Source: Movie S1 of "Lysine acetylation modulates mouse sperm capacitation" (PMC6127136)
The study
The authors treat mouse sperm with deacetylase inhibitors, which raise lysine acetylation, and test how this relates to capacitation, the set of changes sperm need before they can fertilize an egg. Readouts include kinase activity, membrane potential, intracellular calcium, motility and acrosome reaction.

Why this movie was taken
It is the vehicle control of the single-cell calcium imaging series. Non-capacitated sperm from the cauda epididymis of C57BL/6 mice were loaded with the calcium dye Fluo3-AM and immobilized on laminin-coated coverslips. Single panel, confocal, pseudocolour: blue is the lowest and red the highest intracellular calcium. Non-capacitating medium with vehicle (label "+ vehicle") was added about one minute after recording started; the calcium ionophore A23187, 20 µM (label "+ IONO"), was added at the end as a vitality control. Acquired at 3 frames per second; the file has fewer distinct frames than that rate implies, so use the printed clock (0 to 541 sec). No scale bar is visible.

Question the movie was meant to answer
Does the fluorescence of individual sperm change after each addition, and if so when, where in the cell and in how many cells?

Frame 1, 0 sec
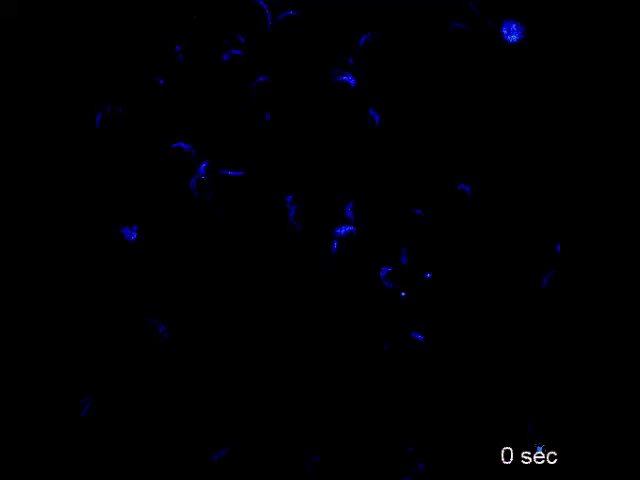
These are mouse sperm from the cauda epididymis, stuck to laminin and not yet capacitated. Each has a hooked head carrying the acrosome, a mitochondria-packed midpiece and a long principal piece that houses CatSper, the main calcium channel. From other work, resting sperm keep cytosolic calcium near 100 nM because pumps and exchangers export it while CatSper passes little current. During capacitation, bicarbonate, a more alkaline cytosol and membrane hyperpolarization favour calcium entry, which supports hyperactivated swimming and prepares for acrosomal exocytosis. Here the medium should not drive that programme, so adding vehicle tests whether solvent and mixing alone disturb calcium. A23187 will then carry calcium across the membranes without needing channels, showing whether each cell still holds responsive dye and a calcium gradient.

At the start the population is at rest: nearly all cells give Fluo3 signal at the bottom of the scale, in short hooked segments that are probably mostly heads, with flagella too faint or too far out of the confocal plane to follow. A few small spots are brighter, perhaps cytoplasmic droplets or damaged cells, and two larger speckled bodies could be heads lying face-on, round cells or clumps. Because Fluo3 is not ratiometric, differences between cells may reflect dye loading or thickness, so each cell's own change over time is what counts.

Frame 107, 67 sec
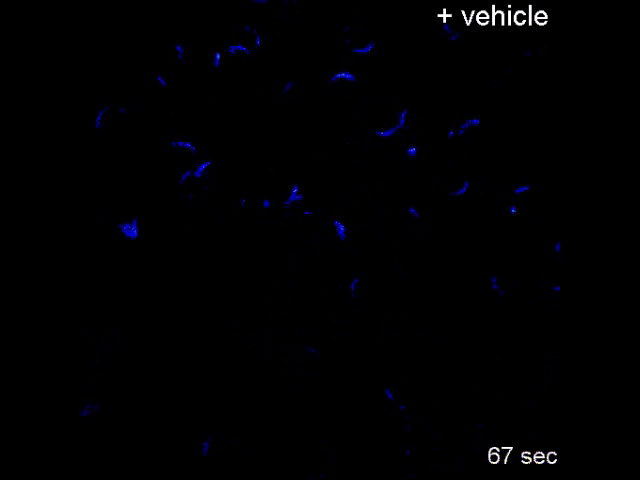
Vehicle causes no population-wide calcium rise: 13 seconds after its label appears, the attached sperm still give Fluo3 signal at the bottom of the scale. Calcium export is probably still matching the small resting influx, with no sign that solvent or mixing has opened CatSper widely. The clearest change is mechanical. More sperm shift or change places from one moment to the next than before the addition, mostly away from the firmly held group, probably because flow dislodged weakly attached cells. One loose body carries a bright crescent past the upper right at 61 to 64 sec. It could be a sperm with raised calcium, or stacked dye at the rim of a turning head, and its neighbours did not follow.

From about 3 to 54 sec, before vehicle, one sperm lay straight and brighter than its neighbours, pivoting about an anchored end, while its flagellum swept round. The strongest signal filled roughly the third of the visible length next to the anchor, probably the head edge-on or the start of the midpiece. This cell looked short and dim at 0 sec and again once vehicle was labelled, so tilting through the confocal plane could explain the brightening as well as a spontaneous calcium transient. Most of it preceded vehicle, so it cannot be a response to it.

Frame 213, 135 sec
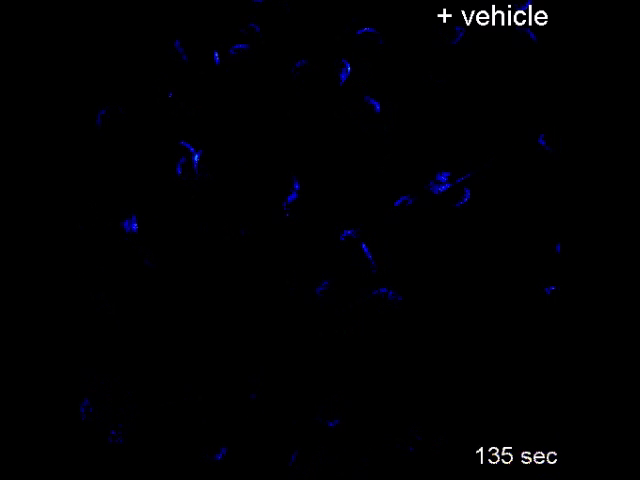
Vehicle still does not raise calcium: more than a minute after the addition, the sperm that held their places keep their Fluo3 signal near the bottom of the scale. A small bright spot lies where two attached sperm touch or cross from about 122 sec, so summed dye probably explains it better than calcium entry. The strongest signal belongs to a loose sperm, whose face-on head carries a bright crescent at 77 to 80 sec and trails one thin flagellum; a similar crescent flashes by at 91 sec. It may be a cell with raised calcium or stacked dye at the head's edge, and the attached cells it passes do not respond. All this fits CatSper remaining mostly closed or its small influx being matched by export.

The cells are quiet in calcium but not in movement. A tethered sperm just below the centre brings its midpiece into view from about 70 sec. The midpiece swings from downward to sideways by 82 sec while the hooked head turns with it, then drops out of the plane near 91 sec and later returns, so dynein is still bending the flagellum and pivoting the cell. Turnover of loose cells settles from about 95 sec, as expected if the addition flow had dislodged many of them. A speckled body like the crescent-bearing one has now arrived among other sperm.

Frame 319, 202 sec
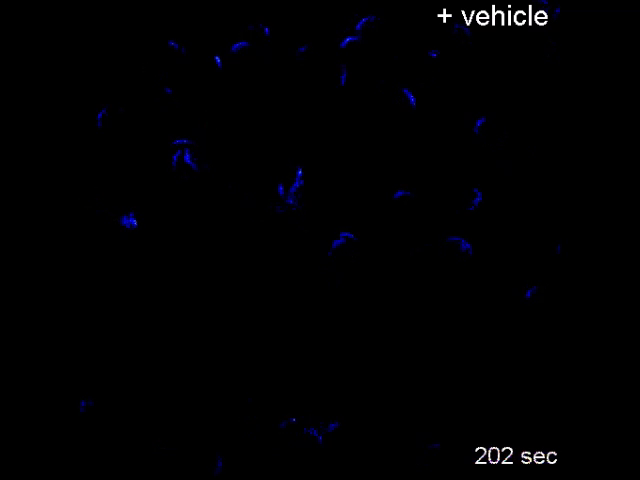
More than two minutes after the addition, vehicle has still not raised calcium in the population: attached sperm stay near the bottom of the Fluo3 scale, so influx and export probably remain balanced. The bright spot where two attached sperm crossed persisted for about a minute and vanished as they separated, supporting summed dye over local calcium entry. The one strong signal came at about 145 to 148 sec, when the visiting speckled body showed a bright crescent and a thin flagellum, so it is probably a loose sperm turned face-on; it was gone by 150 sec. Raised calcium in that one cell is possible, as is stacked or refocused dye, and neighbouring sperm did not follow.

The sperm are still moving. The tethered sperm just below the centre keeps its head in place while its midpiece swings from lower right to straight down and then slightly backward by about 177 sec, and is out of the plane by 181 sec. Another sperm has slid up to touch its head. Several others shift gradually in different directions while neighbours hold still, so weakly held cells are probably propelled by their own flagella and not carried by a shared flow.

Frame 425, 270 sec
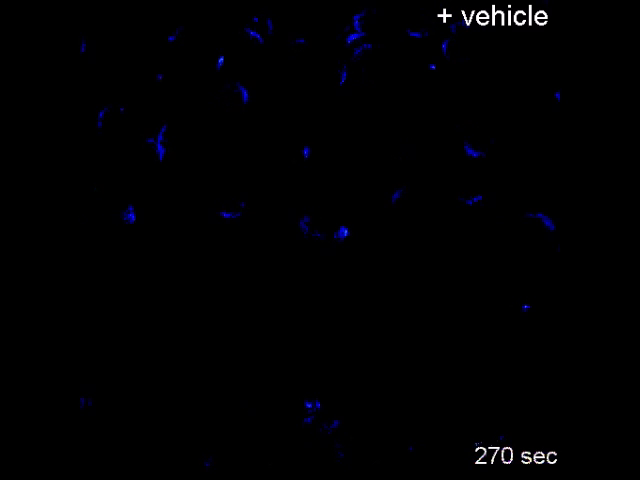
About three and a half minutes after the addition, vehicle has still not raised calcium: sperm that held their places, including the slightly brighter one near the left-hand group, keep their Fluo3 signal low.

Contact between cells again explains a passing bright spot. Three neighbouring sperm drew together, their overlap brightened at about 224 to 237 sec, and the spot faded as they spread apart by 247 sec, which favours summed dye. Two sperm just below the central attached cell also look compact and brighter by 270 sec. They have probably overlapped or tilted, but a local calcium rise cannot be excluded without a longer look.

The sperm remain mobile without a calcium rise. The central cell's companions leave one after another and it stands alone by 259 sec, while another sperm glides steadily away to one side. From other work, basal beating needs ATP and dynein but not the sustained calcium entry that drives hyperactivation, so this movement is compatible with a resting, non-capacitated state.

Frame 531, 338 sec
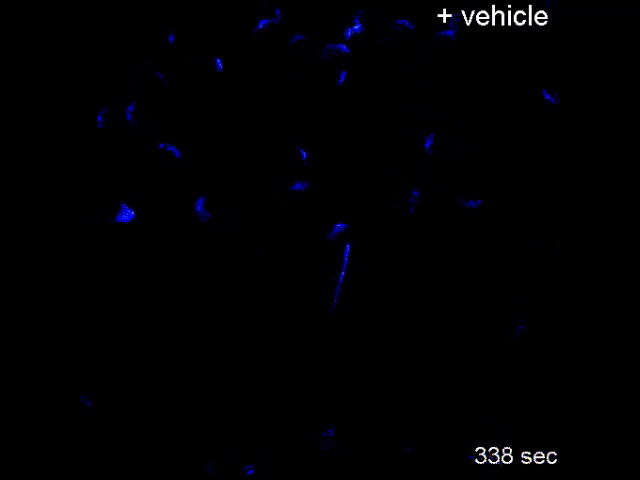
Vehicle has still not produced a shared calcium rise some four and a half minutes after addition: the central attached cell and the steadily brighter cell near the left-hand group keep low Fluo3 signals, so resting influx and export probably remain matched.

The tethered sperm below the central cell shows why a flagellum can seem to light up. Its proximal flagellum lies in view to one side at 282 and 293 sec, is lost at 295, returns as a short downward stub at 300 to 305, and extends downward from 310 to 338. The cell has probably pivoted about its head, bringing the flagellum through the confocal plane, as it did soon after vehicle. This favours tilt for the compact bright spot at 270 sec. The visible segment is about three times the head's length, so it is probably mostly midpiece, which supports reading the short hooked shapes as heads alone.

One body at far left broadens and brightens modestly; a local calcium rise is possible, but so is reorientation or refocused dye.

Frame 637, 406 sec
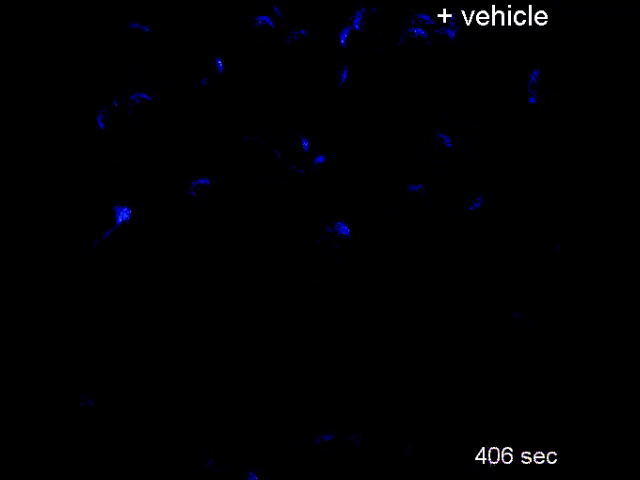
Nearly six minutes after vehicle, the sperm still show no shared calcium rise. The central attached cell and the steadily brighter cell near the left-hand group keep low Fluo3 signals, so resting export probably still matches influx.

The tethered sperm below the central cell adds to the case for tilt. Its midpiece stays in view through 372 sec, gently curved and somewhat more even in signal, then shortens to a stub at 383 and 394 and is gone by 406. The head broadens as the flagellum shortens, suggesting one cell rolling about its anchor and carrying the midpiece out of the confocal plane. Falling calcium alone would dim the midpiece without reshaping the head.

The far-left body now has a thin tail-like extension, so it is probably a sperm with its flat head turned face-on. This favours reorientation for its earlier brightening, though a modest, sustained calcium elevation remains possible. Meanwhile a neighbour shifts around the central cell, touches it and separates, so motility persists without a visible calcium response.

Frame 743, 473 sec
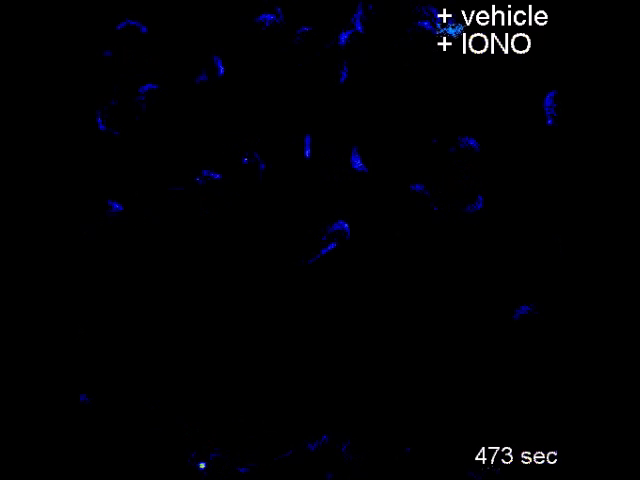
Vehicle never produced a shared calcium rise: attached sperm were still low in Fluo3 when A23187 was first labelled at 459 sec. The ionophore should partition into membranes and exchange calcium for protons without channels. For about 13 seconds nothing shared happens, probably while it mixes and loads membranes. Then, at 472 to 473 sec, the first response appears in many places at once: the central cell, its neighbour, the far-right sperm and a formerly faint cell at lower right all look fuller or brighter than a second or two earlier. Early calcium entry is the likely cause, though a small focus change could add to it. The apparent brightness beneath the label at upper right began in the same frame as the label and is a display effect, so it cannot be read as an early responder.

The intense speck at lower left was already present before the label and keeps shifting, so it is probably a droplet or damaged cell and not an ionophore response. The far-left sperm narrowed and dimmed by 439, supporting reorientation over sustained calcium elevation, while the tethered cell's midpiece returns to view by 473.

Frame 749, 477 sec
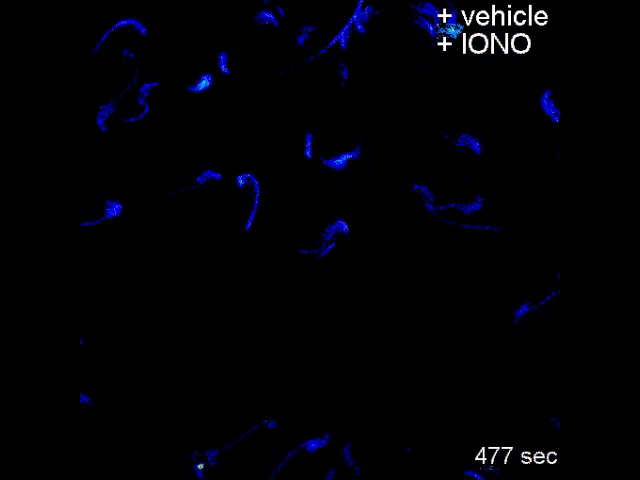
A23187 now raises Fluo3 signal across the whole visible population, about 14 to 18 seconds after its label. Within four seconds the field's summed displayed signal more than triples, heads that were thin hooks fill out, and flagella that were missing or fragmentary come into view. A nearly invisible sperm in the upper-left pair climbs steadily to become one of the brightest responders. The far-left sperm, the arched sperm, the right-hand pair and the narrow central cell, which nearly doubles, gain in the same few seconds. Heads and flagella brighten together at this time resolution, as expected if the ionophore bypasses CatSper and loads membrane everywhere.

A shift in focus may contribute to flagella appearing, but so many scattered cells starting together and keeping their gain favours calcium entry. The response is shared in timing but unequal in size, and most sperm remain in the lower part of the scale, so loading is probably just beginning. The central cell's neighbour keeps swinging its flagellum, so the rise has not yet stopped its beating. Left of centre, a second sperm's head and flagellum come into view as a continuous hook by 476; it is moving, so its filling-in is weaker evidence.

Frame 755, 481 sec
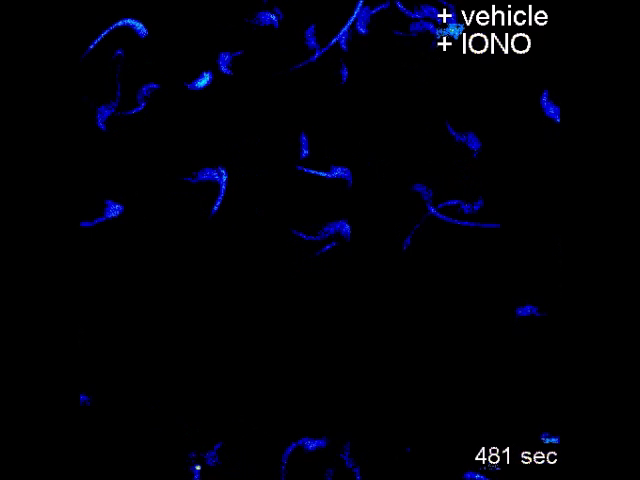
A23187 keeps loading calcium quickly: the summed Fluo3 signal rises by a further two-thirds or so within about four seconds, with gains in nearly every attached sperm. The arched sperm at upper left gives the clearest rise, in its head and along its flagellum, while it keeps its place and shape. The far-left sperm and the right-hand pair also gain without moving much, so calcium entry explains them better than tilt. The bright member of the upper-left pair already levels off, and the narrow central cell pauses after its first gain. Cells therefore start together but differ in how fast they fill, perhaps through unequal membrane loading, export or dye. Most still lie in the lower part of the scale.

Beating continues. The central cell's neighbour swings its flagellum from one side through a deep C-shaped bend at 480 to the other side by 481. In other work, this ionophore raises calcium quickly and stops mouse sperm completely (PMC5024339), so these cells have probably not reached that level.

The cell left of centre curls, straightens and moves against its neighbour, so part of its brightening may be movement into the confocal plane.

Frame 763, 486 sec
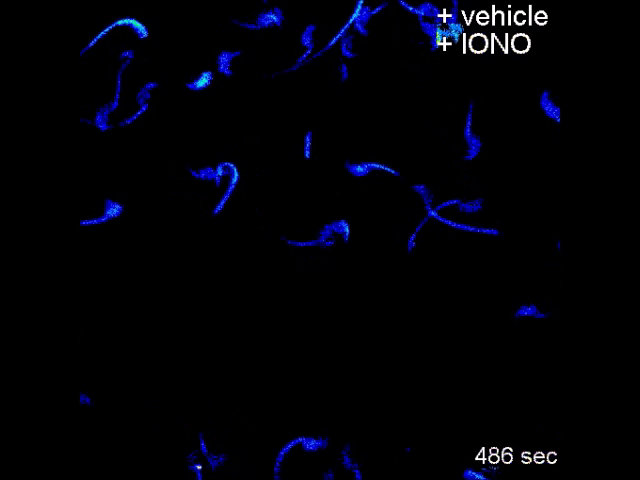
A23187 is still raising calcium across the field, now more slowly: the summed Fluo3 signal grows by about a third over these few seconds. The arched sperm at upper left, which holds its place and shape, climbs further in its head and flagellum. In the crossed pair at right, and in the sperm below the arched cell, thin flagella become more continuous while their heads barely move, so calcium entry is a better explanation than cell movement, though slight refocusing could contribute. Most cells lie in the lower part of the scale even though they are brighter than before the ionophore.

Dynein-driven movement continues some 27 seconds after the label appeared. The central cell's neighbour turns about its anchored head, its flagellum pointing one way, then upward, back again by 485 and to the opposite side by 486. Its signal looks most compact at 482, when it is foreshortened, which favours stacked dye. The brightest cells barely move, whereas several dimmer ones swing freely. Higher calcium might be stopping the beat, but firmer attachment could explain it equally well.

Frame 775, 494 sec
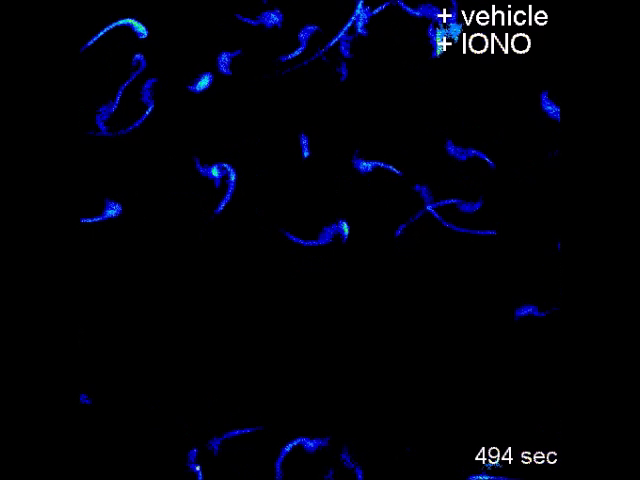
A23187's shared Fluo3 rise slows but does not stop, some 35 seconds after its label appeared. The field gains only about a tenth, with the arched sperm nearly level and the crossed pair almost flat, while the far-left sperm and the central cell keep creeping up. Entry is probably being increasingly offset by export in some cells, although uneven loading would look the same. The clearest new rise is local: in the body below the central cell, the end opposite the flagellum brightens from about 485 and is strongest at 494. This could be calcium rising in one head, but a second head or midpiece pressed against it would also sum dye. The cell left of centre flares at 489, fades, then flares again as it shifts, which favours overlap.

Dynein still drives strong beating. The central cell's neighbour swings its flagellum round by 491 and back by 492, and the sperm to its right flips from tail-up to tail-down between 490 and 491. One flagellum in the crossed pair shifts and thins, so its continuity depends partly on the plane as well as on calcium. Near the lower edge, another tethered sperm begins to lift its flagellum.

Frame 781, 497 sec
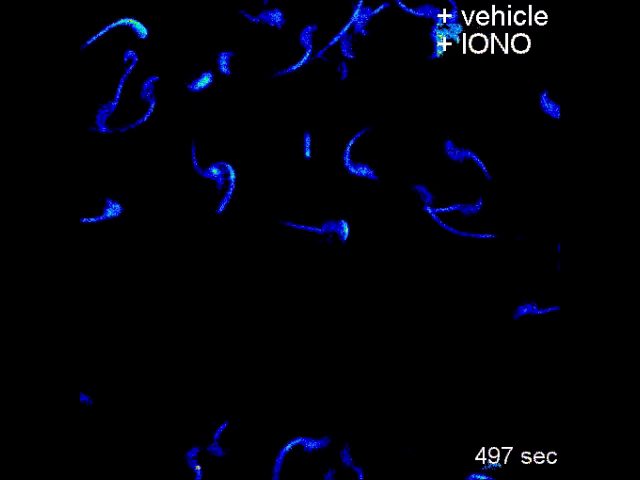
A23187's shared Fluo3 rise is close to a pause 38 seconds after its label appeared: most sperm hold the gain they made and add only a little over these three seconds, which fits export nearly matching ionophore-driven entry, or slow further loading. The arched sperm stays among the brightest.

The bright end of the body below the central cell is probably a second sperm's head, seen edge-on. By 496 a dark gap separates it from its companion, and it keeps its place and brightness while the other cell's flagellum straightens by 497. Its persistence after separation makes summed dye less likely, leaving raised calcium or an edge-on view as explanations.

Dynein still has ATP to work with: the central cell's neighbour swings its flagellum from one side, through foreshortening at 495, into a C-shaped bend on the other by 496. The lower-edge sperm lifts its flagellum from sideways toward upright. One flagellum of the crossed pair straightens near the head as its distal part disappears, probably beating out of the confocal plane and not losing calcium.

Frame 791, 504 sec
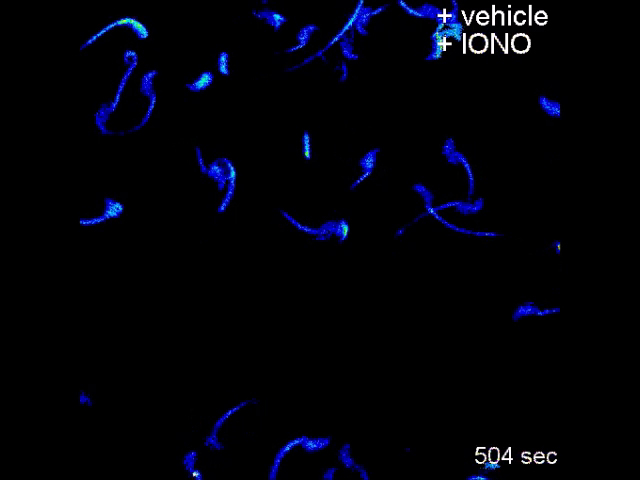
A23187 continues to raise calcium in many sperm some 45 seconds after its label appeared. The narrow central cell, already brighter than before the ionophore, climbs clearly and is strongest at one end by 503 to 504. The dimmer member of the upper-left pair, the far-left sperm, the far-right sperm and one of the two below the arched cell also gain, while the edge-on head below the central cell rises slightly more. Gains in scattered cells that hold their places favour calcium entry, though slight refocusing remains possible. The arched sperm and the brighter member of the pair change little, so the cells that filled first have nearly levelled while slower ones catch up.

The central cell's neighbour still beats strongly: its flagellum reverses direction by 499, returns to a C-shaped bend at 500 and 503, then reverses again by 504. Calcium has therefore probably not reached levels that stop dynein-driven bending in this cell. In the crossed pair, the missing distal flagellum returns from 500, supporting movement out of the confocal plane over calcium loss. The lower-edge sperm passes its flagellum through upright at 499 to the far side by 500, then has it back on the near side by 501.

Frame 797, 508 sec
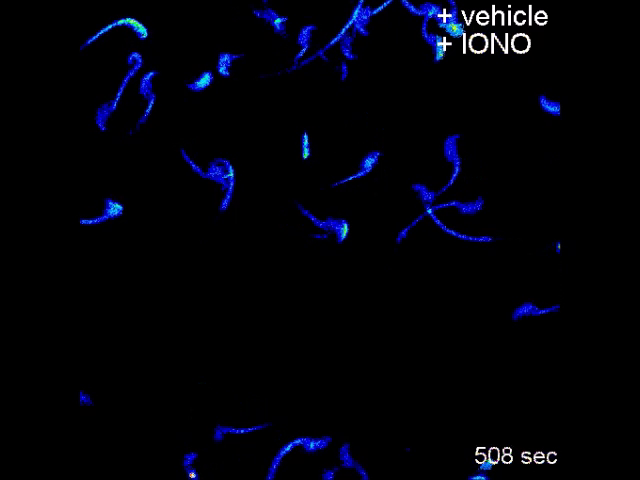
Some 49 seconds after its label appeared, A23187 is still raising Fluo3 signal in the slower sperm: the far-left cell, the dimmer member of the upper-left pair, a sperm below the arched cell and the small one at lower right all gain, while the arched sperm and the brighter pair member are almost level. Cells with a plateau have probably reached a balance between ionophore entry and export, or a limit set by their dye, while the others are still filling.

The central cell shows how much orientation matters. Its head broadens and dims at 505, then narrows and brightens by 506 to 508, as expected if a flat sperm head rolls between oblique and edge-on views and stacks more dye along the optical path. That roll weakens the evidence from this one cell, although its longer climb could still be calcium entry.

Dynein-driven bending continues. The central cell's neighbour sweeps its flagellum to the opposite side at 506 and back by 508, and the upper sperm beside the crossed pair reverses its flagellar curve. Calcium has probably not reached motility-stopping levels in these cells.

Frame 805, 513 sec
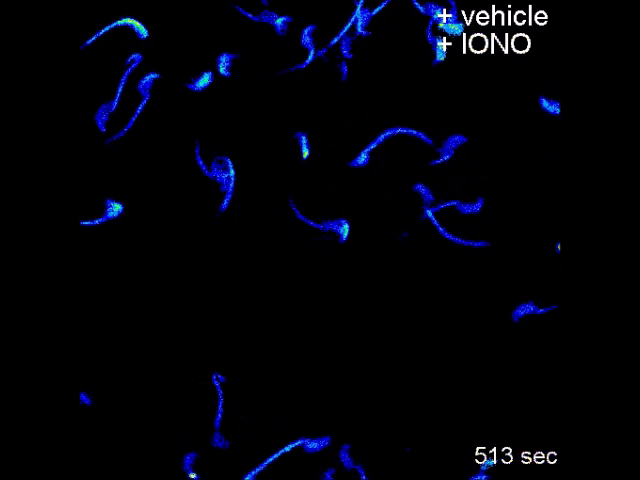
Some 54 seconds after its label appeared, A23187 still adds to Fluo3 signal across the field, and dynein-driven bending remains vigorous. The dimmer member of the upper-left pair, the far-left sperm and the edge-on head gain while staying in place, as expected of slow calcium loading; the arched sperm, already bright, gains only slightly near its bend. The narrow central cell tilts and shows a bent end while its opposite end stays bright, mixing orientation with any calcium rise.

The central cell's neighbour turns about its head, its flagellum swinging downward at 511 and upward at 512 to a long, continuous arch by 513. More flagellum now lies within the confocal plane, so its fuller outline is not by itself evidence of calcium entry. The sperm near the lower edge turns its flagellum from sideways to upright, while its curved neighbour straightens. These cells probably still have ATP and calcium below motility-stopping levels.

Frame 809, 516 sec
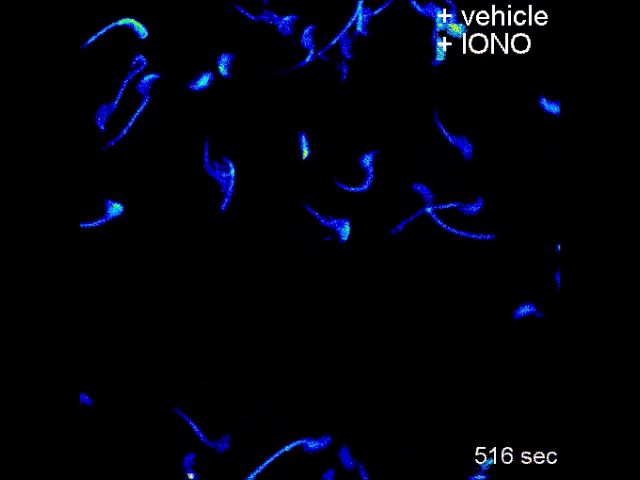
Dynein-driven bending stays vigorous some 57 seconds after the ionophore label appeared, so calcium has probably not reached motility-stopping levels in the beating sperm. The central cell's neighbour straightens its long arch by 514, when its flagellum meets or overlaps that of the sperm to its right and makes one nearly continuous line. By 516 the two have separated: the first has pivoted its head upward and bent its flagellum into a deep hook on the opposite side, while the second points its flagellum up and away. Near the lower edge, another sperm swings its flagellum past upright to the far side of its anchored head.

Over these three seconds A23187 adds only a little Fluo3 signal, within a slow rise still shared by most of the field: the far-left sperm and the edge-on head creep up, and the arched sperm is nearly level. The central cell loses its bent end and becomes a narrow spindle, again suggesting rolling. In the crossed pair, the distal flagellum reappears at low signal, as expected if it beats back into the confocal plane.

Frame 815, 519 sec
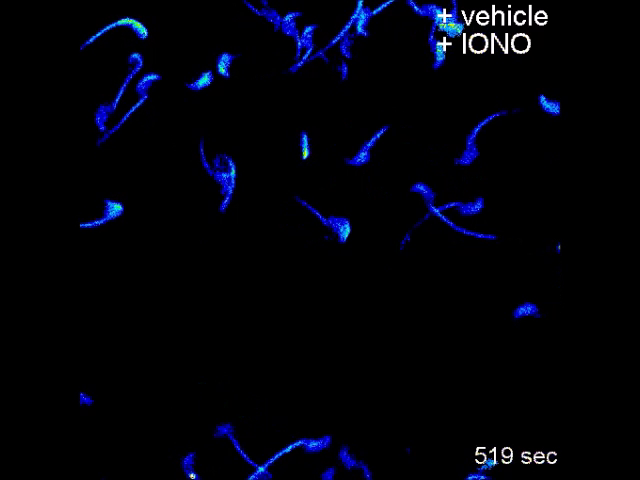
Dynein still drives strong flagellar movement some 60 seconds after the ionophore label appeared, so calcium has probably not reached motility-stopping levels in the moving sperm. The central cell's neighbour reverses almost completely from second to second: its flagellum points up at 517, straight down at 518 and up again at 519, with its head turning too. The sperm to its right swings more gradually into a long arch. Near the lower edge, another turns progressively about its head through roughly half a circle, always the same way round, until its flagellum lies across a neighbour's and the crossing brightens, as expected from summed dye. A tethered sperm that circles in one direction probably has an asymmetric beat or is rolling about its attachment.

These large swings probably combine bending with pivoting about a tether. In other work, mouse sperm beat several times per second, so frames this far apart cannot give beat rate.

A23187's slow Fluo3 gain continues in the lagging cells, such as the sperm to the right of the central neighbour and the dimmer member of the upper-left pair, while the arched sperm and central spindle are nearly level.

